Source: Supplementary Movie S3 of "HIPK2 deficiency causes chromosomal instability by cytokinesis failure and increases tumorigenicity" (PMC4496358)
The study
The authors compare mouse embryo fibroblasts (MEFs) with and without the Hipk2 gene, both primary and transformed with the oncogenes E1A and Harvey-Ras, and examine their cell division, chromosome content and growth.

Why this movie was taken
It belongs to the live imaging of asynchronous, polyclonal E1A/Ras MEFs at passage 3 after the stable populations were established; S2 and S3 show Hipk2-/- cells. A single DIC view, 40x objective, 37°C and 5% CO2; no fluorescent marker, so grey levels show only cell relief. The full recordings lasted 24 h; this clip's printed clock runs from 0.0 to 255.5 min, shown at one frame per 250 ms. The scale bar's length is not given.

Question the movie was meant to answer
How do cells of this genotype behave over time as they go through the cell cycle, and what is the outcome of any division?

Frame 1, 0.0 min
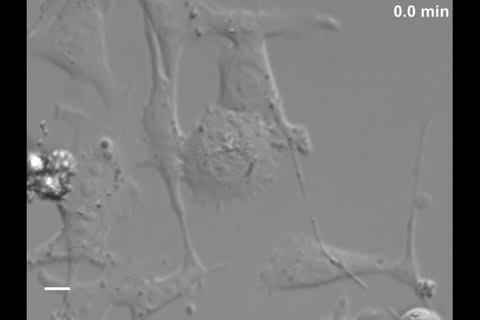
These are mouse embryo fibroblasts transformed with E1A and Harvey-Ras, probably lacking Hipk2. E1A releases E2F from Rb-family control and Ras sustains growth signalling, so the cells are pushed repeatedly through the cycle. A normal division begins as the fibroblast loosens its adhesions and its actomyosin cortex rounds it up. The spindle separates the chromosomes, an actomyosin ring pinches the cell, and the daughters respread while still joined by a midbody bridge, which must be cut at abscission. In other work, HIPK2 was found at the midbody, where it phosphorylates histone H2B, and its loss hindered abscission and produced tetraploid or binucleate cells. The recording tests whether divisions here finish as two separate cells.

At the start, most cells look to be in interphase: they lie flat and adherent, some drawn into spindles with long, thin processes, and none shows a metaphase plate or cleavage furrow. The central cell spreads broadly around a granular, organelle-rich middle, beside an elongated neighbour. A domed cell at the lower edge could be mitotic or merely poorly attached, and the refractile clump at the left is probably dying cells or their remains. The thin processes cannot be called midbody bridges, since no division has been seen; DIC relief alone does not reveal ploidy.

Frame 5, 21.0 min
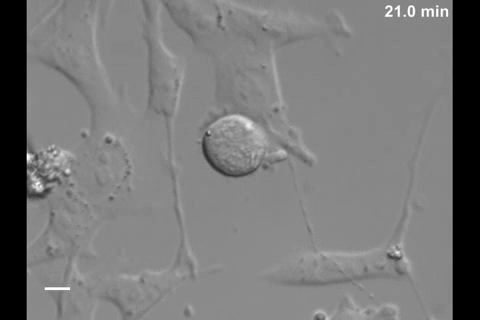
The central fibroblast has almost certainly entered mitosis. Through 7 min its margin draws inward and leaves short spikes, probably retraction fibres still anchored to the substrate. It then collapses quickly into a lopsided dome by 14 min and a nearly perfect sphere by 21 min. In other cells, CDK1–cyclin B drives this step: integrin adhesions disassemble while Ect2 and RhoA load the cortex with myosin II, whose tension, opposed by osmotic pressure, makes a stiff sphere with room for a spindle. The smooth outline, without widespread blebbing, argues against apoptosis; the small lobe beside its neighbour is probably incompletely retracted cytoplasm or a local bleb.

The earlier interphase reading of this cell needs correcting: it was probably already in late G2 or prophase. No metaphase plate or furrow is visible yet, so its exact stage is unclear. The elongated neighbour, still adherent, pulls its body away along a thinning tail, which is migration rather than division.

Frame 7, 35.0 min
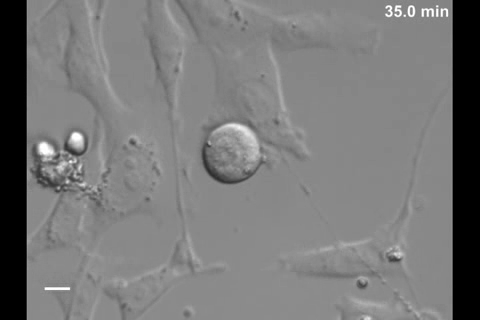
The central fibroblast is holding in early mitosis, probably prometaphase, while its spindle assembles and captures chromosomes. It stays a smooth sphere and has become slightly more compact, and the side lobe breaks into small blebs by 28 min, then is almost gone by 35 min. This supports unfinished retraction under a contracting cortex. Its coarse, thread-like interior at 21 min becomes finer, which could reflect condensed chromosomes gathering or just a shift in focus; no plate or furrow is visible. In other cells, unattached kinetochores keep APC/C inhibited, so a wait this short is normal and does not indicate an arrest.

The surrounding interphase cells keep migrating: the fibroblast above pushes out a broad, thin protrusion, probably driven by Rac and Arp2/3. The flat cell at the left shifts toward the mitotic cell and the refractile clump moves with it, so the two are probably attached. This carries the clump further into view with two smooth, refractile bodies on it. Similar bodies were already there at 0 and 7 min, so they are probably old dead-cell remains, not new blebs. The flat cell's two rounded inclusions could be nucleoli or small nuclei, so its ploidy remains unknown.

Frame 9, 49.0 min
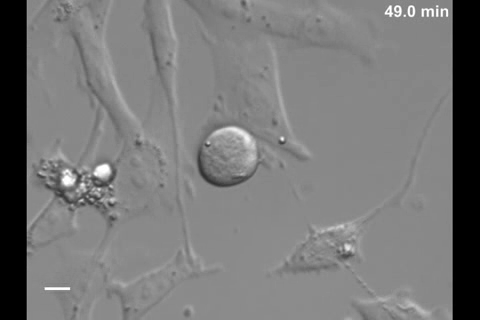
The central fibroblast is still in mitosis before anaphase, about 28 min after it was first seen as a full sphere. Its cortex stays taut while the interior remains coarse, with no convincing plate or furrow, so chromosomes are probably still attaching or aligning. The slight flattening of its side is too small to call elongation. This duration is still compatible with an ordinary checkpoint-controlled mitosis.

The lower-right fibroblast shortens its flat body into a compact, rough-edged form by 49 min, yet keeps its long tail and anchoring spikes. That suggests actomyosin contraction during migration; early mitotic rounding is possible but unproven. At 35 min one thin process runs from the neighbour's foot, past the mitotic cell, to the lower-right fibroblast and on beyond it as a beaded thread. From 42 min the contracting fibroblast pulls this line into a bend, and its middle thins until it is barely visible, while both end pieces stay pointed at each other. The process is probably being stretched; a break is possible but not seen. With no division filmed to form it, this is not evidence of abscission.

In the upper fibroblast, a nucleus-like oval now lies within the protrusion, as expected if the body follows its leading edge. The flat cell's paired inclusions look more like nucleoli inside one large nucleus.

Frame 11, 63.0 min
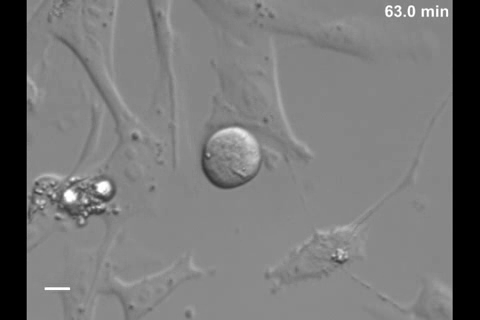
The central fibroblast is still held before anaphase, now about 42 min after it was first a full sphere. Its cortex remains tense and smooth, and no spindle-length elongation or furrow has appeared. The short oblique line inside its lower side is too small and peripheral to call a metaphase plate. Checkpoint signalling from a few unattached kinetochores could explain the wait, which is somewhat long but not proof of arrest.

The slender fibroblast loses its grip on the cell below: its long process still reaches it at 56 min, but by 63 min ends well short. Rapid recoil suggests adhesions gave way under actomyosin tension.

The lower-right fibroblast flattens again, weakening the earlier suggestion of mitotic rounding. Its beaded thread lengthens as the cell at the other end moves away; this could be a tether or an old division bridge, but its origin was not filmed.

The clump's two refractile bodies persist, favouring dead-cell remains over transient blebs.

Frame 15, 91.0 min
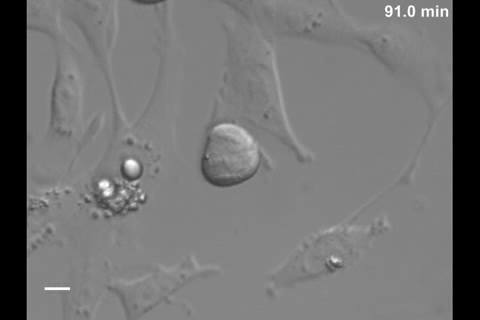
The central fibroblast has probably left its long pre-anaphase wait. It stays spherical through 84 min, then by 91 min loses its symmetry: one flank flattens and the upper end narrows. About 70 min after full rounding, this would fit anaphase, when APC/C releases separase and destroys cyclin B, and RhoA begins concentrating myosin at the equator. The faint bands inside could be chromosome masses, but neither separated sets nor a true furrow is clear, so transient cortical contraction remains possible.

The lower-right fibroblast loses its beaded thread, faint at 70 min and gone by 77 min, as the partner cell moves away. Traction probably broke or detached it; with its origin unfilmed, abscission cannot be inferred. A single oval nucleus now appears in the flattened cell, further weakening the mitotic reading.

A teardrop-shaped fibroblast enters at the left and spreads. At the upper edge a domed cell appears, possibly another one rounding for mitosis, though only its margin shows.

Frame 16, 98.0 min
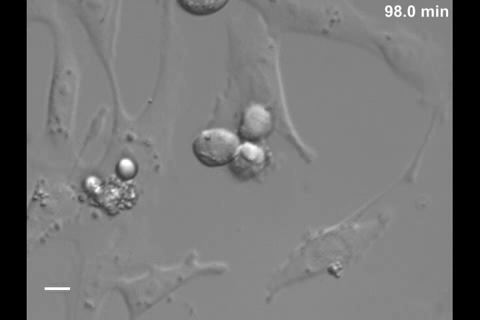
The central fibroblast is splitting three ways instead of two. Within 7 min its single rounded body becomes three lobes meeting at a common centre: one smooth and oval, two rounder and slightly out of focus, probably lying higher, with the lowest one blebbing. This supports anaphase onset near 91 min, when the lopsided, roughly three-cornered outline was probably early tripolar shaping. Three spindle poles would create three midzones, each recruiting Ect2 and RhoA to build a furrow. The blebs suggest cortical tension at the poles rather than death.

Extra centrosomes are the likeliest cause, perhaps inherited through an earlier failed cytokinesis, as reported after HIPK2 loss; pole splitting during the long wait is possible too. Merotelic or missing attachments would explain the roughly 70 min delay. A giant bleb posing as a third daughter is not excluded, since neither chromosomes nor poles are visible, and furrows may still regress.

The upper-edge cell now shows a smooth, rounded margin, strengthening the case for mitosis.

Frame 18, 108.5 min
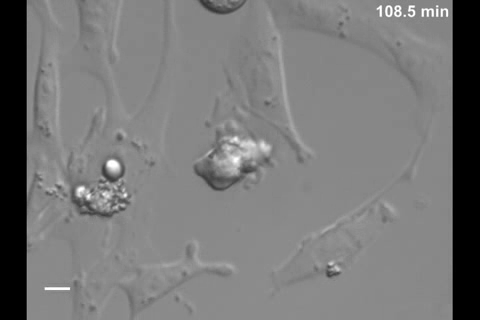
The three products are contracting and blebbing so strongly that their furrows can no longer be judged. At 101.5 min three lobes are still recognisable: the oval one tapers toward the shared centre, while the upper one has shrunk and drawn in against the lower. By 108.5 min they have collapsed into one lumpy, angular mass with blebs along its upper and outer sides, and no clear boundary separates the lobes.

Myosin II probably contracts the cortex unevenly, and cytoplasm bursts outward as blebs; in other dividing cells, polar blebs relieve pressure as the furrow closes (PMC8065111). In the paper's Hipk2+/+ recording, a cell that cleaves in two is just as ragged about 5 min after its cleft appears, yet its daughters separate. This stage alone therefore does not show that cleavage has failed. The furrows could still be regressing, as happens when midzone microtubules or trapped chromatin cannot sustain local RhoA, which would leave one cell with several nuclei. Early apoptosis after a damaging mitosis is a third possibility: lasting blebbing and shrinkage would favour death, while flattening would favour survival.

The upper-edge cell stays smooth and round, still consistent with mitosis.

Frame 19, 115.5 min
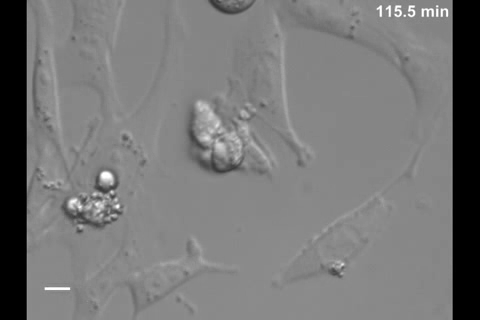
The dividing fibroblast has resolved into separate lobes again and may be starting to respread. The lumpy mass of 108.5 min is now a tapered, elongated lobe joined by a sharp cleft to a rounder one, with a smaller lobe tucked against them and a thin, wedge-shaped sheet reaching toward the neighbouring fibroblast. This favours daughters pressed together during mitotic exit: as CDK1 activity falls, cortical tension relaxes, integrin adhesions re-form and Rac-driven actin pushes out lamellae. If the sheet belongs to a daughter, it argues against apoptosis, though a few small blebs or vesicles remain beside it. Part of it overlies a thin strip that has lain beside the cell since it rounded up, so only the broader wedge is new.

Clefts do not prove separate cells. Some lobes may still share cytoplasm, and partial regression, for instance two products from a three-way split, remains possible. The smooth oval in the rounder lobe could be a re-forming nucleus or an overlying bulge.

The upper-edge cell remains round, with no visible furrow.

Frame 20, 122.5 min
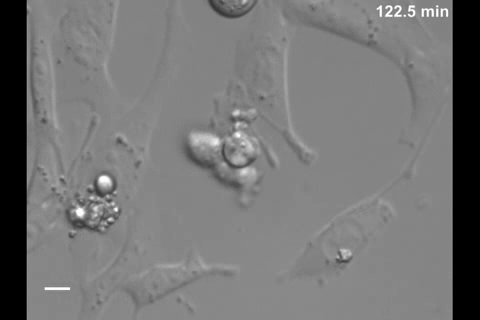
The dividing fibroblast is still contracting and reshaping rather than settling down to respread, so my respreading reading at 115.5 min now looks premature. Its wedge-shaped sheet has been withdrawn, leaving only the thin strip that has lain beside the cell since it rounded, probably an adhesion left behind at that time. The tapered lobe has become a blunt oval, a sharply outlined sphere sits at the centre, and a third lobe bulges below with a ragged tip. The oval and lower lobes are less sharp, so they probably lie higher, poorly attached.

Three lobes again fit a three-way cleavage, but such rapid remodelling also fits one cell whose unevenly tensed, RhoA-driven cortex keeps squeezing cytoplasm between bulges. Small blebs or vesicles persist on the neighbour's side, keeping early apoptosis possible. Separation remains unproven.

The lower-left fibroblast withdraws its upright protrusion while keeping the lateral one, probably as it settles on a migration direction. The upper-edge cell stays round, without a furrow.

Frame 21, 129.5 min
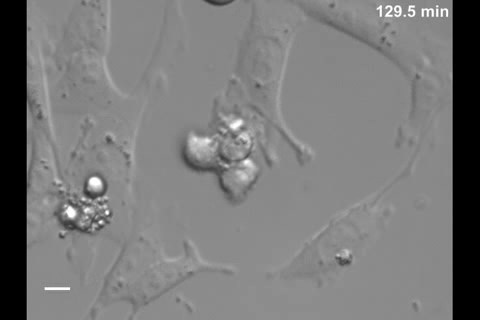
The dividing fibroblast keeps its three-part form and the clefts between the parts deepen, so this interval favours a three-way cleavage over one cytoplasm sloshing between bulges. The same three lobes persist for 7 min around a common centre: the oval one rounds up and gains a pointed corner, the central sphere stays put, and the ragged lower one fills out into a compact, angular body. That corner and taper may be where actin protrusions are starting to grip or ruffle as mitotic tension falls, but none of the lobes has flattened. Small blebs remain clustered around the central lobe, so its cortex is still unstable and early apoptosis is not excluded. Hidden cytoplasmic bridges could still join the lobes, leaving fusion possible.

The lower-left fibroblast broadens and re-extends its upright protrusion, so its direction was not settled as I suggested. The refractile clump again shifts with the flat cell. The upper-edge cell has nearly left view, so its mitosis can no longer be judged.

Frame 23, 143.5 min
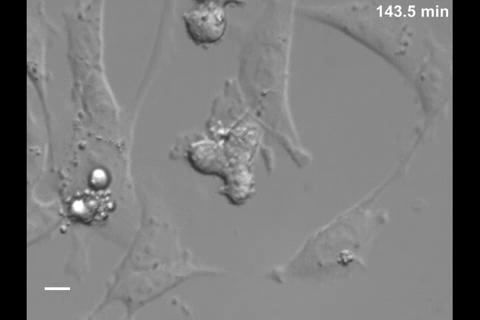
The three-lobed fibroblast is now leaving its rounded state and starting to respread. By 136.5 min the oval and lower lobes come into sharp, granular focus, as if settling onto the substrate; by 143.5 min all three look less domed, the oval one pushes out a thin, ruffled sheet on its free side, and the lower one grows short spikes. Falling CDK1 activity probably lets integrin adhesions re-form and Rac and Arp2/3 drive lamellae. Active ruffling without shrinkage weakens the apoptosis reading.

The clefts deepened at 129.5 min have become shallow, and granular cytoplasm looks continuous between the lobes. Furrows may be regressing, which would give a multinucleate cell, but unseparated daughters flattening against one another would look similar.

The upper-edge cell had not left for good: it comes into view within 7 min, compact and rough with small surface projections. It may be a daughter displaced by a division out of view, since another dark edge adjoins it, but no furrow was filmed.

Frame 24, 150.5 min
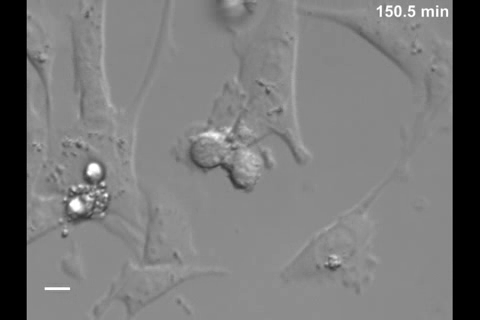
The dividing fibroblast is spreading one of its three products while the other two contract again. The lobe beside the neighbour, a thick granular mass at 143.5 min, has lost its dome: by 150.5 min a thin granular sheet with straight new margins reaches from its small remaining thick part across the lower body of the neighbour. Integrin adhesion and Rac-driven protrusion have probably overtaken cortical tension there first. Some of its cytoplasm may also have passed into another lobe through an open connection, but flattening explains the loss of height without it.

The two other lobes still obey myosin II. The one on the free side tightens into a smooth dome, and the lower one loses its spikes, pulls in toward the shared centre and rounds up, though ruffled sheets persist around them. The ragged strip along the neighbour's other margin is a poor candidate for a product, because a ragged corner already lay there before the division. The continuing shape changes keep death possible, but widespread blebbing is absent.

The upper-edge cell blurs and shifts, so it is probably loosely attached. A sharp border now crosses the base of the lower-left fibroblast's upright protrusion, which may therefore be an overlapping cell rather than its own extension, as I had assumed.

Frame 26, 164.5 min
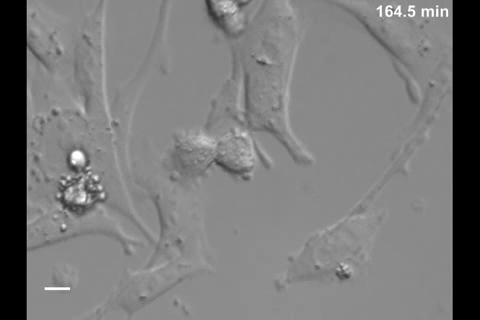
The dividing fibroblast now has one well-spread product and two thicker ones that are beginning to respread. By 157.5 min the granular sheet over the neighbour's lower body has its own sharp margins; by 164.5 min it is a compact, nearly rectangular body with a border just below the neighbour's nucleus. It lies where the third lobe flattened, so it is most likely the third daughter overlapping the neighbour, although a different cell sliding in cannot be wholly excluded.

The other two lobes lie side by side at 157.5 min, both granular; by 164.5 min the one on the free side has lost its dome and carries a ragged, ruffling fringe, while its partner stays thicker and angular with a few small blebs. Adhesion and Rac-driven protrusion are probably starting to outweigh cortical tension, earlier in one lobe. The sharp cleft between them persists, favouring separate daughters over fusion, but a cytoplasmic bridge could still be hidden there. The strip along the neighbour's margin sharpens into an elongated body, then a triangle, but it was there before the third lobe flattened and is probably a process of another cell.

The upper-edge cell now looks lobed and granular, compatible with division or blebbing. The lower-left protrusion broadens toward the pair.

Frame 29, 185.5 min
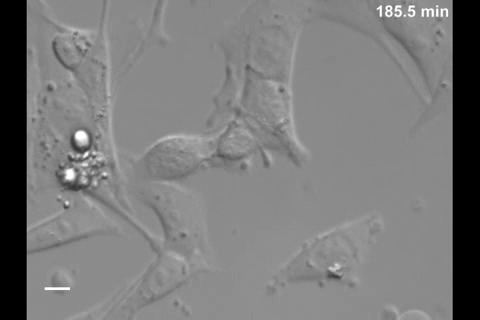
All three products of the division are now returning to interphase form, which argues strongly against death. The two outer ones lose their ruffled, blebbing surfaces by 178.5 min; by 185.5 min the free-side product is a smooth, flattened lens with a pointed leading tip, while the middle one stays smaller and more rounded. Integrin adhesions have probably taken over from cortical tension. Their bodies draw apart, leaving a narrow, tapering arm between them. It may be a cytoplasmic bridge awaiting abscission or overlapping processes; no midbody is resolved, so separation is still unproven.

The third product keeps its place across the neighbour's lower body and now shows a nucleus-like oval of its own, with a sharp border between it and the neighbour's nucleus. That explains two nuclei in what looks like one fibroblast: the two cells overlap. A small dark granule marks the product's upper corner. The products differ in size, which would fit uneven partitioning by a tripolar spindle. The triangular strip along the neighbour shrinks to a ragged remnant, weakening further its case as a daughter.

The lower-right fibroblast loses its long tail within 7 min, probably by rapid detachment and recoil. The upper-edge cell leaves view, its fate unknown.

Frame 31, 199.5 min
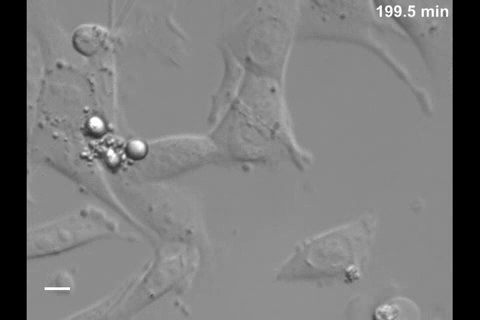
The division's products are completing their return to interphase form, which makes early death very unlikely. A large nucleus-like oval lies in the free-side product at 192.5 min. The middle product, still a small rounded lobe at 185.5 min, flattens into an angular sheet by 192.5 min, and by 199.5 min it too holds a nucleus-like oval. With the mottled oval in the third product over the neighbour, this suggests three re-formed nuclei, one from each lobe of the three-way cleavage. Integrin adhesions and actin protrusion now probably outweigh cortical tension in all three.

The narrow arm between the free-side and middle products persists at 192.5 min, then widens into a broad junction without a visible midbody or snapping event. It could be overlapping lamellae or reopened cytoplasm, so abscission remains unproven. The middle and third products meet along a wrinkled line beneath the neighbour's lower edge, where contact and continuity look alike. The ragged strip smooths into a tapered body along the neighbour and shows no nucleus, so it is probably a cell process.

At the upper left, a small cell rounds up beside a granular cluster; poor attachment or early death seems likelier than mitosis. The dead-cell clump, now showing a separate third refractile body, drifts onto the elongated product's tip.

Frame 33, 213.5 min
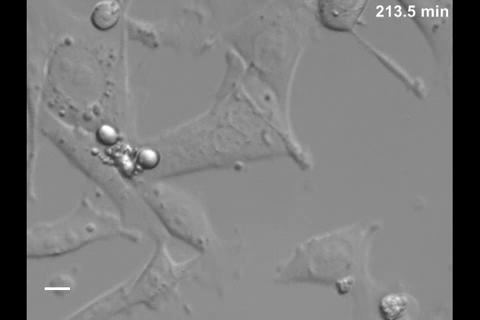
The failed three-way division now looks most likely to be ending as one cell. At 199.5 min an inflected junction still separated the free-side and middle products; by 206.5 min it has nearly smoothed out, and by 213.5 min one broad, triangular sheet with continuous margins spans both. This favours furrow regression, with lobes rejoining through cytoplasm never cut by abscission, though closely overlapped daughters remain possible.

The third product seems to be joining them. By 213.5 min two nucleus-like outlines lie close together in the sheet, the upper one against the neighbour's slanting lower edge, while only a shrinking triangle of the third product remains beyond that edge, with its dark granule but no clear nucleus. Its nucleus has therefore probably become the upper outline, although its passage under the edge is not clearly seen. The free-side product's nucleus is faint in the thin sheet. In other cells, multipolar divisions often end this way, with daughters fusing again into multinucleate cells (PMC4891019).

The upper-right fibroblast, still spread at 206.5 min, contracts into a smooth dome within 7 min, trailing a straight, anchored process. Mitotic rounding is likely, though tail-anchored retraction could look similar.

The flat cell's nucleus is now clearly a single large oval ringed by granules. Its size would fit extra DNA, but flattening also enlarges nuclei. Below it, the overlapping fibroblasts draw apart, leaving a sharply bordered lens-shaped cell.

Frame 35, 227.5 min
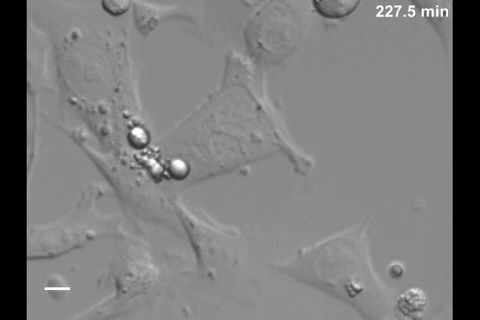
The failed division's product now behaves as one spread cell with probably three nuclei, which strengthens the case for furrow regression. Its triangular sheet stays continuous for another 14 min with no cleft reopening. Two nucleus-like outlines lie close together inside it, and a third, fainter one curves beside the refractile clump, where the free-side product's nucleus was last clear. Three nuclei are what a three-way cleavage without abscission should leave. Closely overlapped daughters are not fully excluded.

The upper neighbour pulls off the sheet, still spread at 220.5 min but a disc by 227.5 min. As it leaves, the third product's dark granule stays at the sheet's edge, and its distance from a granule in the neighbour nearly doubles in 14 min, so this part belongs with the divided cell and not with the neighbour. The neighbour's own large nucleus remains outlined in the disc, so its rounding is either tail-release contraction or comes before nuclear envelope breakdown. A border crosses the base of the sheet's upper arm, which shows no nucleus and may belong to another cell. The upper-right fibroblast draws its anchored process into a beaded stub, then becomes smooth, supporting mitotic rounding.

The lower-left fibroblast contracts into a teardrop, then a granular bulge; its lens-shaped neighbour narrows, then fans out, both probably migrating.

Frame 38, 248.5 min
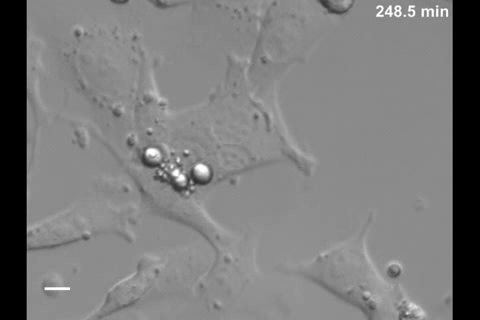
The product of the failed division is staying spread as one cell, and its nuclei are now easier to read. Two rounded outlines lie side by side in the continuous sheet, the larger above the smaller, and both hold their places for 21 min with no cell border seen between them. A third arc beside the refractile clump is visible throughout this interval, partly hidden by the clump. It lies where the free-side product's nucleus had been, and the overlapping flat cell has its single nucleus well away from it. The cell is therefore probably trinucleate, one nucleus from each lobe, as expected if all the furrows of a tripolar cleavage regressed. The unequal sizes would fit uneven chromosome partitioning, but outline size does not measure DNA. The third product's dark granule now lies inside the sheet next to the larger nucleus, which supports that lobe having rejoined the others.

The upper neighbour re-extends a corner by 241.5 min and is well spread by 248.5 min, so its disc shape was tail-release contraction rather than mitotic rounding. The lower-left fibroblast also recovers, lengthening into a spindle with a broad lamella ahead, as in contraction-and-protrusion migration. The upper-right cell remains rounded as it leaves view, its outcome unknown.

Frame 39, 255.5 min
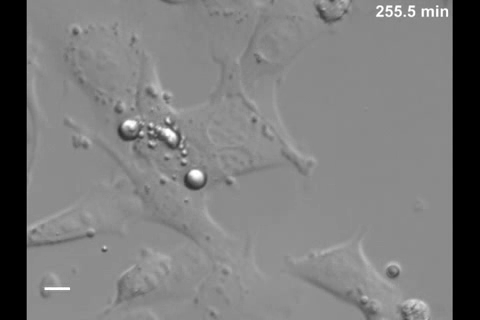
The failed division ends this recording as one spread cell that is probably trinucleate. Its two clear, unequal nuclear outlines stay side by side with no cell border between them, about 157 min after the three-way split. The third outline is less certain here: as the refractile clump stretches, part of a curved edge shows beside it, in the place held by the third arc before. Together with the rejoining of all three lobes, this best fits complete furrow regression. Without membrane or DNA markers, closely overlapped daughters, or a two-nucleus cell with a third body lying over it, remain possible. The sheet's upper arm now runs into a fan-shaped body above, favouring contact with another cell or an overlapping process.

The upper-right fibroblast had not left view for good: its smooth, rounded surface is now densely knobbly. This could be blebbing during mitotic exit or early apoptosis; no furrow is visible.

The clump stretches into a chain, probably as the cells carrying it move apart, which supports loosely attached dead-cell remains. The lower-left fibroblast shortens again into a ruffled, compact body, continuing its contraction-and-protrusion cycle.

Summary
These E1A/Ras-transformed fibroblasts cycle between adherent, migrating interphase and rounded mitosis. In other cells, cortical tension drives rounding, the spindle positions the furrows, and abscission finally separates the daughters. Here the central fibroblast withdrew its margin from about 7 min and was a sphere by 21 min. It stayed round for about 70 min, perhaps under checkpoint delay. It lost symmetry at 91 min and had three lobes by 98 min, probably through tripolar cleavage. The lobes collapsed together at 108.5 min, were distinct again at 129.5 min, and kept blebbing and contracting. One lobe flattened across a neighbour by 150.5 to 164.5 min, and the other two respread from about 164.5 min. By 199.5 min each product probably held a nucleus. By 213.5 min a continuous sheet spanned two of them and the third was joining it. From 227.5 to 255.5 min the sheet held two clear nuclear outlines and a fainter third beside the refractile clump, suggesting furrow regression and a probably trinucleate cell. Neighbours meanwhile migrated by protrusion, contraction and tail release. The upper-right cell rounded near 213.5 min and was knobbly by 255.5 min, with no furrow seen.

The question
The movie answers partly. It shows one fibroblast rounding, dwelling in mitosis, splitting abnormally into three lobes and respreading alive (21, 91, 98, 129.5, 164.5 and 185.5 min). The likeliest outcome is failed cytokinesis, with all three lobes rejoining as one multinucleate cell (213.5 to 255.5 min); two nuclei are fairly secure, the third is probable. No midbody, DNA or membrane is marked, so overlapping daughters are not excluded. The paper's other recordings give a comparison. In the Hipk2+/+ one, a cell cleaves in two within 5 to 10 min of its last round view and has two separate, spreading daughters by about 55 min. In the other Hipk2-/- one, two lobes rejoin into one body within about 20 min and part only about five hours later. These fit cytokinesis defects after HIPK2 loss (PMC6021368). However, each follows one chosen cell, and this clip's genotype is only probable, so the movies cannot show cause or frequency.

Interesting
First, cleavage was three-way. Extra centrosomes from an earlier failed division could explain it, as could pole splitting during the long wait. Three-way furrowing is fairly secure, its cause is not. Centrin and tubulin reporters, with cells tracked from the preceding division, would separate the two explanations.

Second, the third lobe was easy to lose. It flattened across the upper neighbour, and for almost an hour looked like part of it. A dark granule in it later stayed with the sheet when the neighbour pulled away, so it probably rejoined its sisters. If so, one failed division turned one cell into one with three nuclei, as reported after multipolar mitoses in other cells (PMC4891019). Confidence is moderate. H2B and membrane reporters in z-stacks would test it.

Third, the lobes blebbed for about 75 min after splitting, against 35 to 40 min in the Hipk2+/+ division. Blebbing itself is therefore ordinary here, and only its length stands out. Perhaps cortical RhoA activity stayed high, or trapped chromatin delayed exit. With one cell each, the difference may be chance. RhoA and CDK1 biosensors alongside labelled chromatin, in many Hipk2+/+, Hipk2-/- and rescued cells, would test both.

